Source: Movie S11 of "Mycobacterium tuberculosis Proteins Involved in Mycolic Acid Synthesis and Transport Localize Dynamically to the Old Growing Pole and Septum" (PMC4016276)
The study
The authors fuse Mycobacterium tuberculosis proteins that make or transport mycolic acids (long-chain lipids of the mycobacterial envelope) to GFP, express them in the non-pathogenic relative M. smegmatis mc2 155, and film where they are during growth and division.

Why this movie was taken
It follows MmpL3, a mycolic acid transporter, with GFP fused to its C-terminal end. The fusion is made from a plasmid under an acetamide-inducible promoter; no second fluorescent protein is present. Live bacteria grow under an agar pad at 37°C with 0.02% acetamide, seen by wide-field fluorescence microscopy. Left panel: bright field (shown in red) merged with GFP (green). Right panel: the same field, GFP only. One frame per hour, clock printed from 00:00 H to 17:00 H; time zero follows about 1 h of agar setting and 3 h of pre-incubation under the inducer pad. Scale bar 5 µm.

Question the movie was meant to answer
Where in the cells is the MmpL3-GFP signal, and does its distribution change as the bacteria grow and divide?

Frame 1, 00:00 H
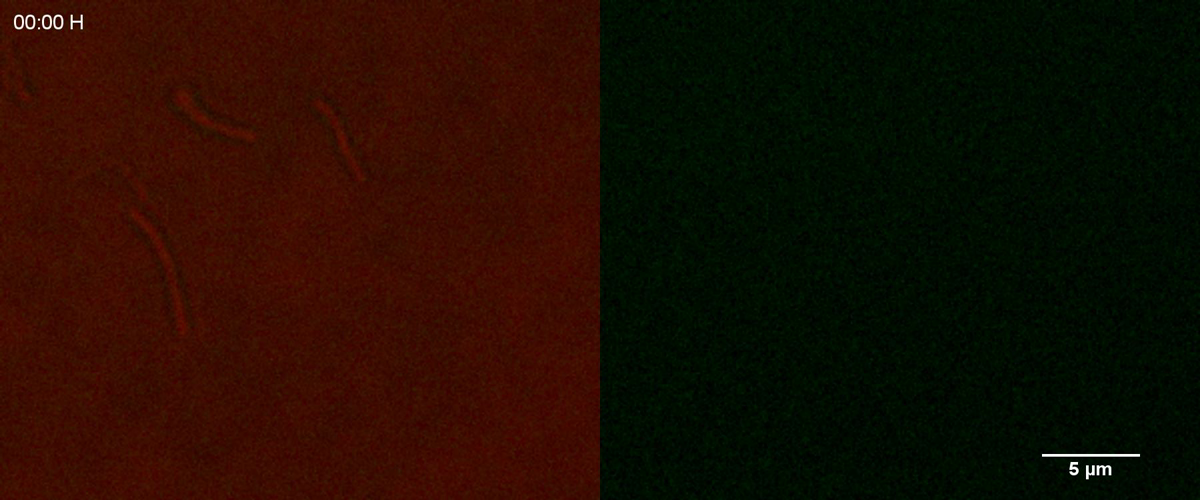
These rod-shaped *M. smegmatis* cells grow by adding new envelope near their poles rather than along their sides, as is known from other work, and they divide by building a septum near mid-cell that matures into two new poles. Each growth site needs peptidoglycan, arabinogalactan and an outer layer of mycolic acids. Mycolates are made in the cytoplasm and joined to trehalose. MmpL3, an inner-membrane transporter, moves this trehalose monomycolate across the membrane, and enzymes outside then attach the mycolates to the wall or form trehalose dimycolate. The experiment asks whether MmpL3 is spread around the membrane or concentrated where envelope is built, at poles and septa, and whether that pattern shifts through the cell cycle.

At time zero, four curved rods lie under the agar, roughly 4.5–7 µm long, with more partly in view at the field's edge. One of them, thin, bent and faint, lies end to end with the longest rod; the two may be sisters from an earlier division. None shows a clear septum, though bright field at this contrast could miss one. No MmpL3-GFP rises above background in any cell despite about 3 h under inducer, so its location cannot yet be read. Probably too little fusion has been made or has matured to fluoresce. This does not mean the cells lack MmpL3, since any native, untagged transporter would be invisible here.

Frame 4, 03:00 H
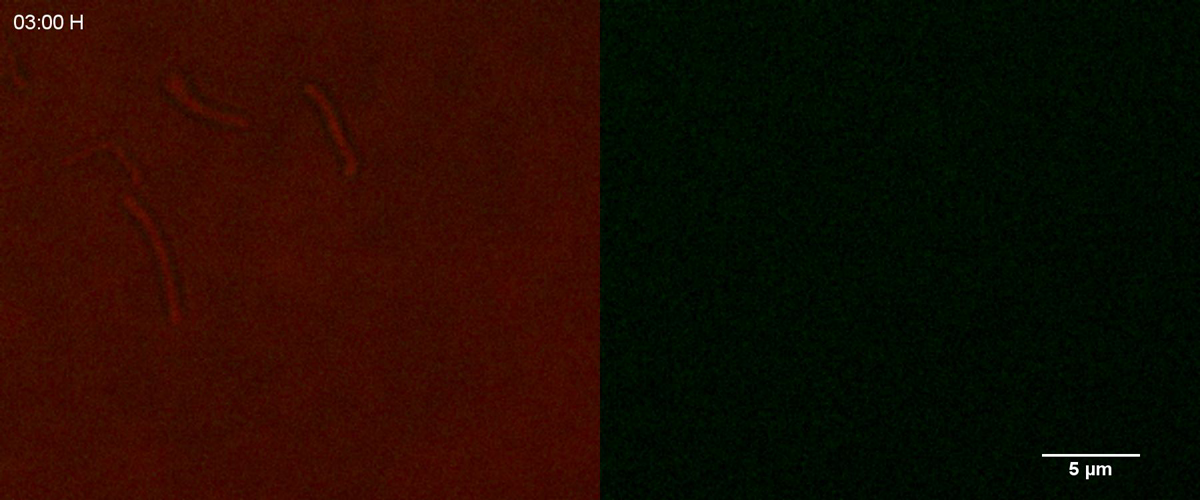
The bacteria are still barely growing after three hours, roughly one doubling time for *M. smegmatis* in good conditions at 37°C in other work. The longest rod stays near 6.5–7 µm, the thick-ended one near 4.5 µm, and the thin, bent one is unchanged apart from focus. Only the remaining isolated rod may have lengthened, by a few tenths of a micrometre, which is close to what focus changes alone could produce; a slight bend now shows near one of its ends. No cell visibly divides. They are probably in lag, adjusting to the agar pad and inducer, though imaging stress or a burden from the fusion could also slow them.

MmpL3-GFP remains undetectable in the GFP panel, at poles and along the sides alike. Slow metabolism would limit both synthesis of the fusion and the envelope growth it might serve, so its location remains open.

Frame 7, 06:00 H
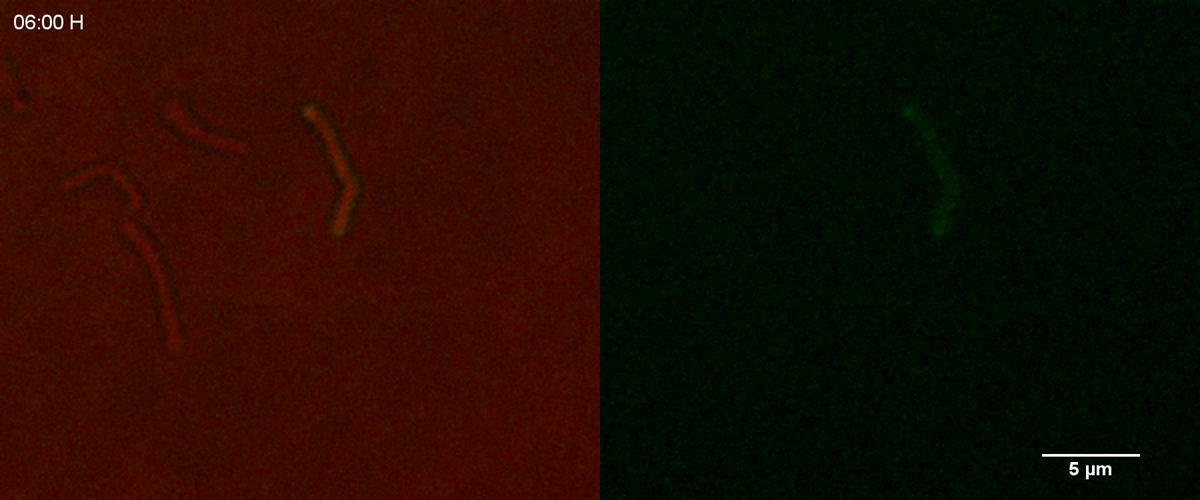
One bacterium, the isolated rod, has left lag and begun making MmpL3-GFP as it grows, and the first fusion to stand out sits at its growing pole. The cell lengthens from about 5 to 7 µm in three hours, supporting the earlier hint of growth. Its bend serves as a landmark: the arm beyond it extends from roughly 1 to 2.5 µm, while the longer arm changes little. This fits insertion of new envelope mainly at one pole, though its polar age is unknown. No septum is visible.

The fusion becomes just detectable at 04:00, faint along the whole cell but about twice as bright at the pole that is extending, and this remains so at 05:00. By 06:00 the whole cell is brighter and the slower-growing pole has caught up, each end standing at roughly 1.6–1.7 times the sidewall. Early delivery to the active growth site is therefore plausible, but the later enrichment of both poles shows that the fusion does not simply track elongation. Wide-field blur cannot yet separate membrane from cytoplasm.

The other fully visible rods neither elongate clearly nor fluoresce. They may be dormant, damaged or dead. Growth and fusion production coincide in one cell, probably because both require active metabolism; this does not show that the fusion drives growth.

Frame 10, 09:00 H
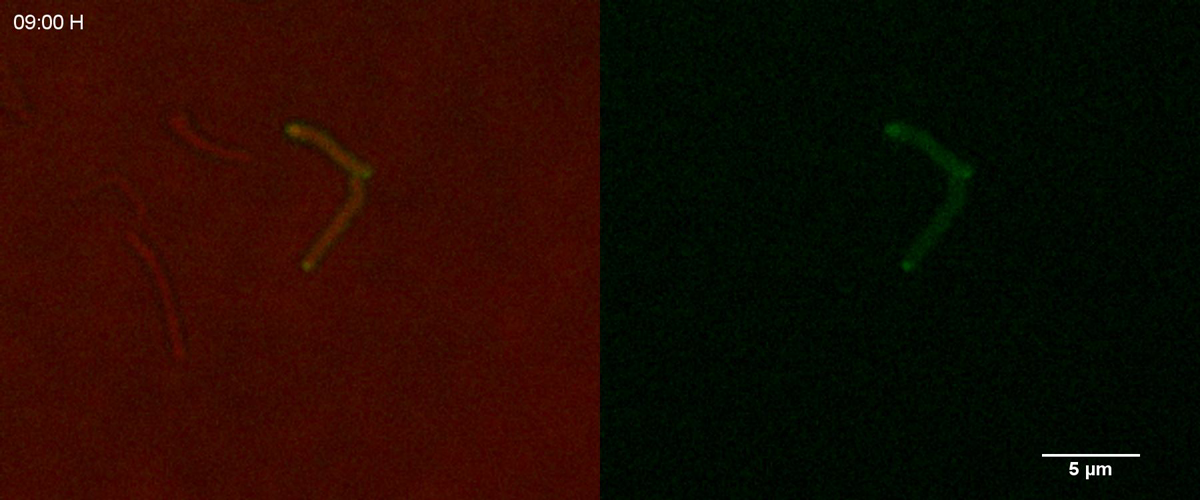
The active bacterium completes a division, and MmpL3-GFP concentrates at the division site. At 07:00 the fusion forms a narrow mid-cell band, brighter than either pole, splitting the roughly 7.5 µm rod into similar halves. By 08:00 the halves hinge sharply there, and by 09:00 their new poles are offset. In other work, this V-snapping follows rupture of the outer wall around a finished septum. Recruitment to septal envelope synthesis is likely, although two closely apposed septal membranes would also brighten the band.

Both old poles now hold clear foci, strengthening the tentative polar enrichment, and signal persists at the new-pole junction. Weaker sidewall signal rises too, as the fusion accumulates.

The daughters, now about 4.5 and 5.5 µm, grow unequally. The longer one carries the outer pole that extended earlier, consistent with continued growth at that pole. The other rods still neither grow clearly nor fluoresce.

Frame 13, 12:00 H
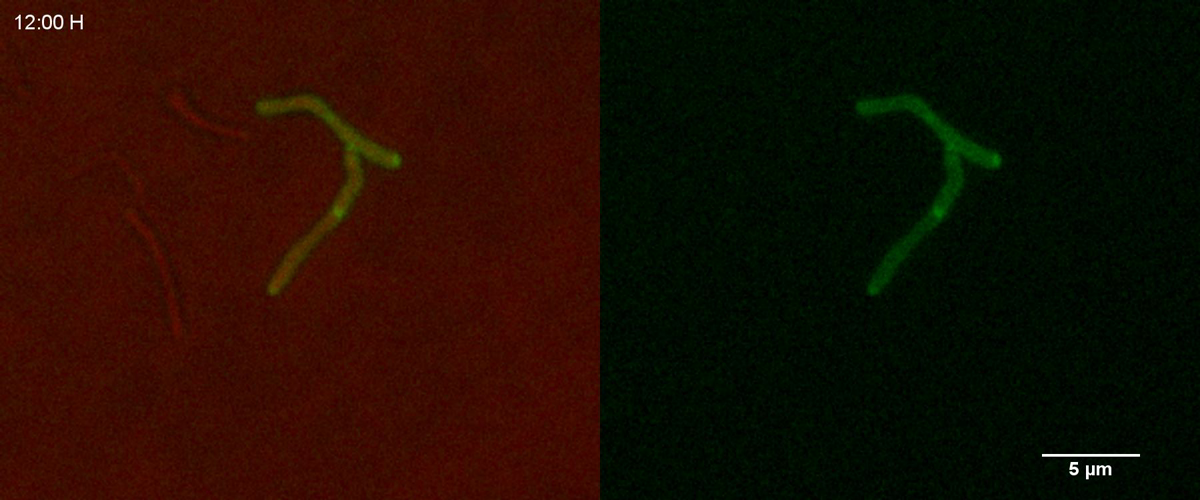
Both daughters are now growing well, and MmpL3-GFP is gathering at the next division site in each. Their combined length rises from about 10.5 to 17 µm in three hours, close to 16% per hour. Each adds a little over 3 µm, so the earlier difference in growth has not widened. The shorter daughter's new pole now projects about 2.5 µm past its sister, consistent with growth at that pole, although sliding may contribute.

In the longer daughter, a MmpL3-GFP band at 11:00 becomes a sharp focus by 12:00, more than twice the sidewall level, probably at a septum and nearer the new pole. The cell has not visibly separated. In the shorter daughter, a spot about 1.5 times the sidewall appears at 11:00; it is fainter at 12:00 but stays just short of the midpoint as the cell lengthens, so it is probably a septum too.

The old-pole foci lose prominence in two ways. In the longer daughter the pole keeps its brightness while the sidewall rises around it. In the shorter daughter the focus itself dims between 10:00 and 11:00, just as the mid-cell spot appears. The fusion may be moving from pole to septum, but that pole also seems to settle from a tilted position into the focal plane, which would dim it as well. The shorter daughter's new pole stays bright. Continued induction may be filling the membrane beyond the sites that recruit the transporter. The other rods remain inactive.

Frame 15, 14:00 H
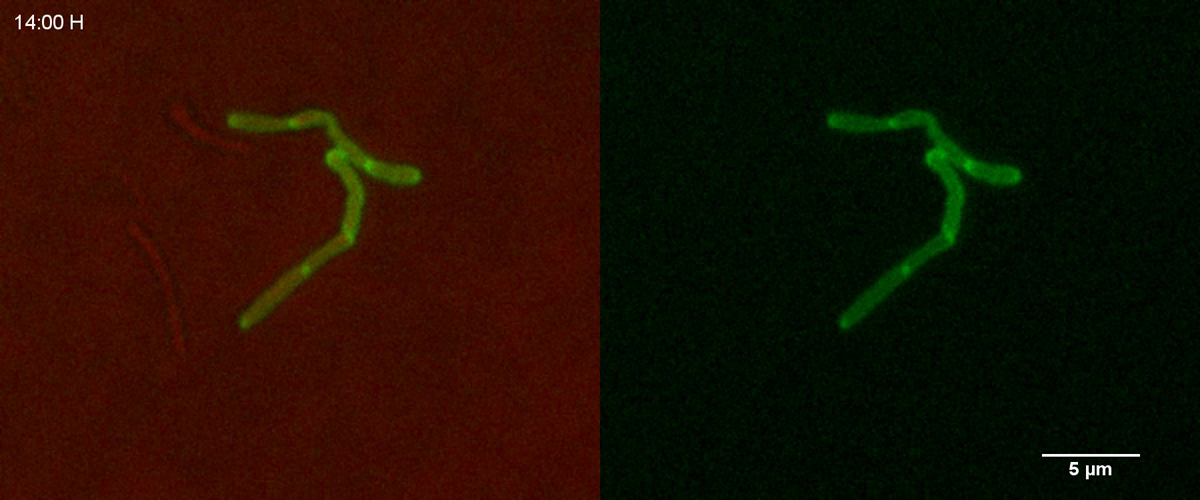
The lineage keeps growing and dividing, and MmpL3-GFP gathers at the next round of division sites while the last round separates. Combined length rises from about 17 to 22.5 µm in two hours. At the longer daughter's septum, an angle of about 25° at 13:00 sharpens to about 45° by 14:00, so its halves are probably hinging apart. MmpL3-GFP persists at that junction, now presumably new poles, at about twice the sidewall.

The shorter daughter is also dividing, at the mid-cell spot seen since 11:00. Bright field shows a constriction there at 13:00 and a break with a sharp fold at 14:00, where the fusion has dropped back to sidewall level. Recruitment may therefore end around separation, though parting of two apposed membranes would also dim the site.

New foci mark the following septa. Each half of the shorter daughter gains one, about 3.2 and 2.7 µm from the outer ends, and the longer daughter's outer half, about 7 µm long, gains one nearer its new pole. Successive septa are thus starting before sisters have moved apart.

The longer daughter's rounded inner pole is bright, and its inner half carries about 1.6 times the sidewall signal of its outer half, perhaps because faster growth dilutes the fusion there. The other rods remain inactive.

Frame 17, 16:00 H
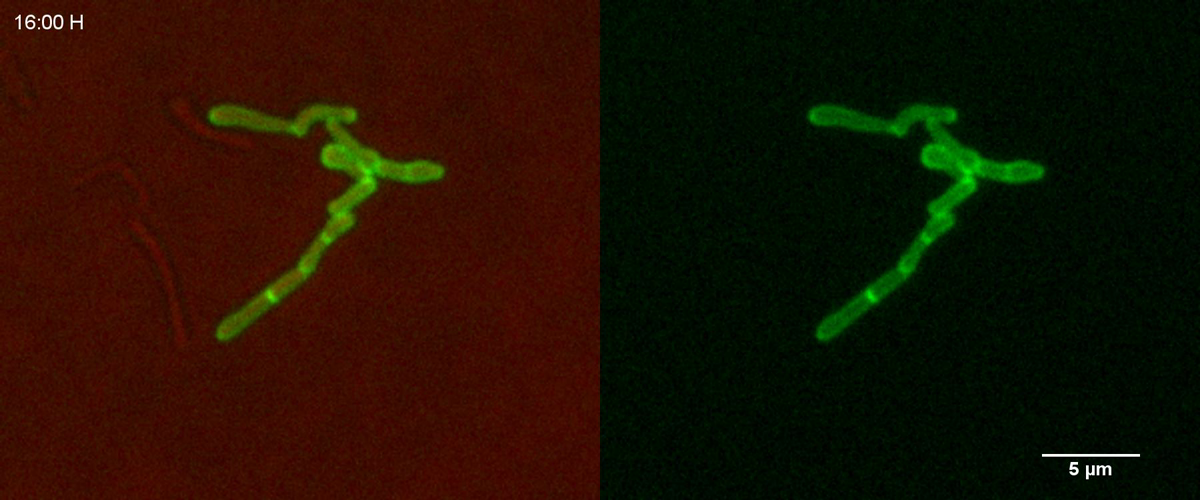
The lineage divides nearly in step, and MmpL3-GFP marks successive septa before the cells separate. The shorter daughter's two halves, already folded at their junction, have slid past each other by 15:00, leaving offset poles. At its outer 14:00 focus, the cells hinge sharply by 16:00.

In the longer daughter, the inner half, which had no band at 14:00, is folded at a bright junction by 15:00, and poles at the older junction slide past each other by 16:00. The outer focus of 14:00 becomes a bend, with new bands in the cells on either side. The outermost cell's band is the brightest, about 2.6 times the sidewall. A faint band also starts near the middle of the shorter daughter's other outward-pointing cell.

Combined length reaches roughly 29 µm, so growth continues at close to its earlier hourly rate, although overlap makes the centre uncertain. Some cells also broaden: the shorter daughter's outermost cell goes from about 0.9 to 1.1 µm across. MmpL3-GFP now outlines cells around a dimmer interior, favouring membrane over cytoplasm. As sidewall signal accumulates, old poles stand out less than septa. The other rods remain inactive.

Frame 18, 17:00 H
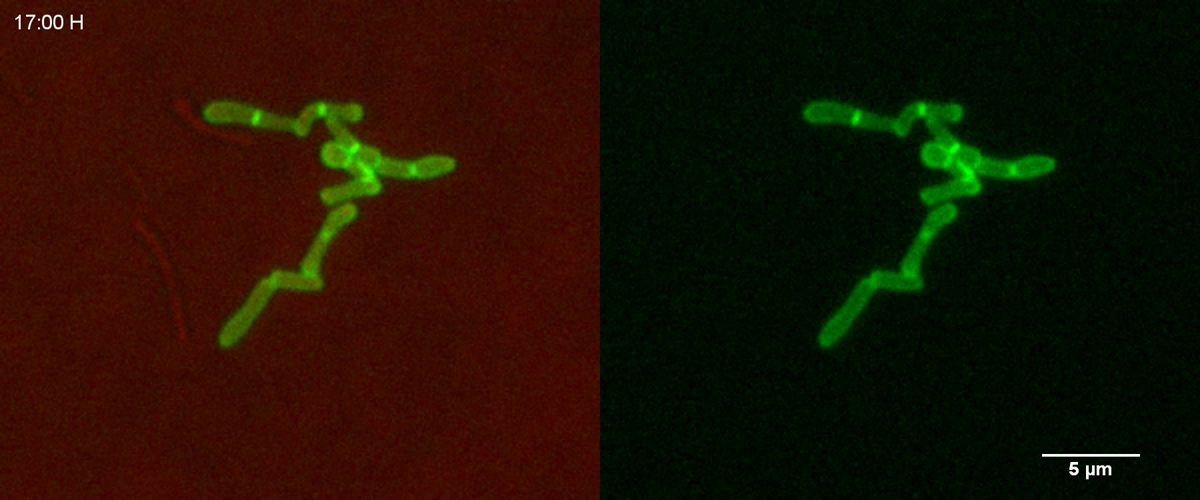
MmpL3-GFP marks one round of separations and the start of the next. In the longer daughter's lineage, the outermost cell's bright band at 16:00 becomes a sharp V by 17:00, so its sisters snapped apart within the hour. The fusion at that junction falls from about 2.6 to 1.4 times the sidewall, leaving the two new poles only modestly enriched. Probably recruitment ends when the septum is finished, though parting of two apposed membranes would also dim it. The outer sister lengthens from about 3.5 to 4.3 µm while the inner gains only about 0.2 µm, again consistent with growth at the older pole. Farther in, a clear gap opens between cells that were still touching.

New bands appear in the shorter daughter's outermost cell and at the bend of its neighbour, each more than twice the sidewall and absent at 16:00, so recruitment takes an hour or less. The faint band already present in the other outward-pointing cell brightens. Combined length reaches about 33 µm, shared among at least 13 compartments, many of them only 2–3 µm long. Crowding obscures the centre. Rounded cells there show a rim around a dimmer interior, supporting membrane localization. Old poles remain weakly enriched at most. The other rods never visibly grew or fluoresced, so this pattern comes from one founder's lineage.

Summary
*M. smegmatis* extends its envelope near the poles and divides by septa that mature into new poles. MmpL3 supplies the mycolate precursor, trehalose monomycolate, across the inner membrane. Only one founder became active here. It elongated from about 5 to 7 µm by 06:00, mostly on one side of its bend. MmpL3-GFP became detectable at 04:00, brightest at the growing pole, and by 06:00 marked both poles. The fusion formed a mid-cell band at 07:00, about three times the sidewall, the halves hinged at 08:00, and by 09:00 their poles were offset, with clear old-pole foci.

Both daughters then grew. Combined length rose from about 10.5 µm at 09:00 to 17 at 12:00, 22.5 at 14:00 and 33 at 17:00. New septal foci appeared at 11:00–12:00, the next ones by 14:00–15:00, and another round at 16:00–17:00, often before sisters had moved apart. Meanwhile the fusion filled the sidewalls, so poles stood out less, while new division bands stayed distinct. The other rods never visibly grew or fluoresced.

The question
Largely yes for division sites, only partly for poles. MmpL3-GFP lies around the cell periphery, probably in the membrane, and concentrates at division sites and, less consistently, at poles. Its distribution changes: at the growing pole at 04:00–05:00, both poles at 06:00, mid-cell at 07:00, old poles by 09:00, and then successive septa. Junctions dim as they separate: one fell to sidewall level by 14:00, another from about 2.6 to 1.4 times the sidewall by 17:00. In the study's companion film, GFP alone fills cells evenly without septal bands, so the pattern belongs to the MmpL3 part of the fusion. Other work with MmpL3-mVenus likewise finds polar signal, stronger at the old pole, and mid-cell recruitment at septation (PMC10148836).

One lineage, induced expression and wide-field blur limit the answer. Two apposed septal membranes can brighten a band without recruitment. In another companion film the membrane domain of MmpL3 alone also brightens at septa, but in the bands measured usually less (about 1.3–1.9 against 1.9–3.2 times the sidewall). Geometry may thus explain part of the band, but that truncated protein is not a neutral marker. Transport itself was not measured.

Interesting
1. Division outpaces elongation. Combined length takes about 4.5–5 hours to double throughout, yet new septa come roughly every 2.5–3 hours after 11:00. Mean compartment length falls from about 4.3 µm at 12:00 to 2.5 at 17:00, and some outer cells broaden from about 0.85 to 1.0–1.1 µm. The companion GFP-only cells stay long and thin and their lineage doubles in area in about 4 hours. Fusion burden is one explanation; light or pad conditions are others. Confidence is high for the shortening, low for the cause. Compare inducer doses, empty-vector cells and 3D imaging.

2. Sister compartments carry unequal fusion. The longer daughter's inner half is about 1.25 times as bright as its outer half at 12:00 and 1.6 times at 14:00. Faster old-pole growth may dilute the fusion, or older membrane may retain it. Confidence is high for the difference, low for the cause. Pulse-label MmpL3 and new envelope separately.

3. Only one founder woke. The others could be dormant, damaged or dead, and plasmid loss alone would not explain their lack of growth. The difference is certain, its cause unknown. Add viability dyes, a constitutive reporter and longer filming of many cells.

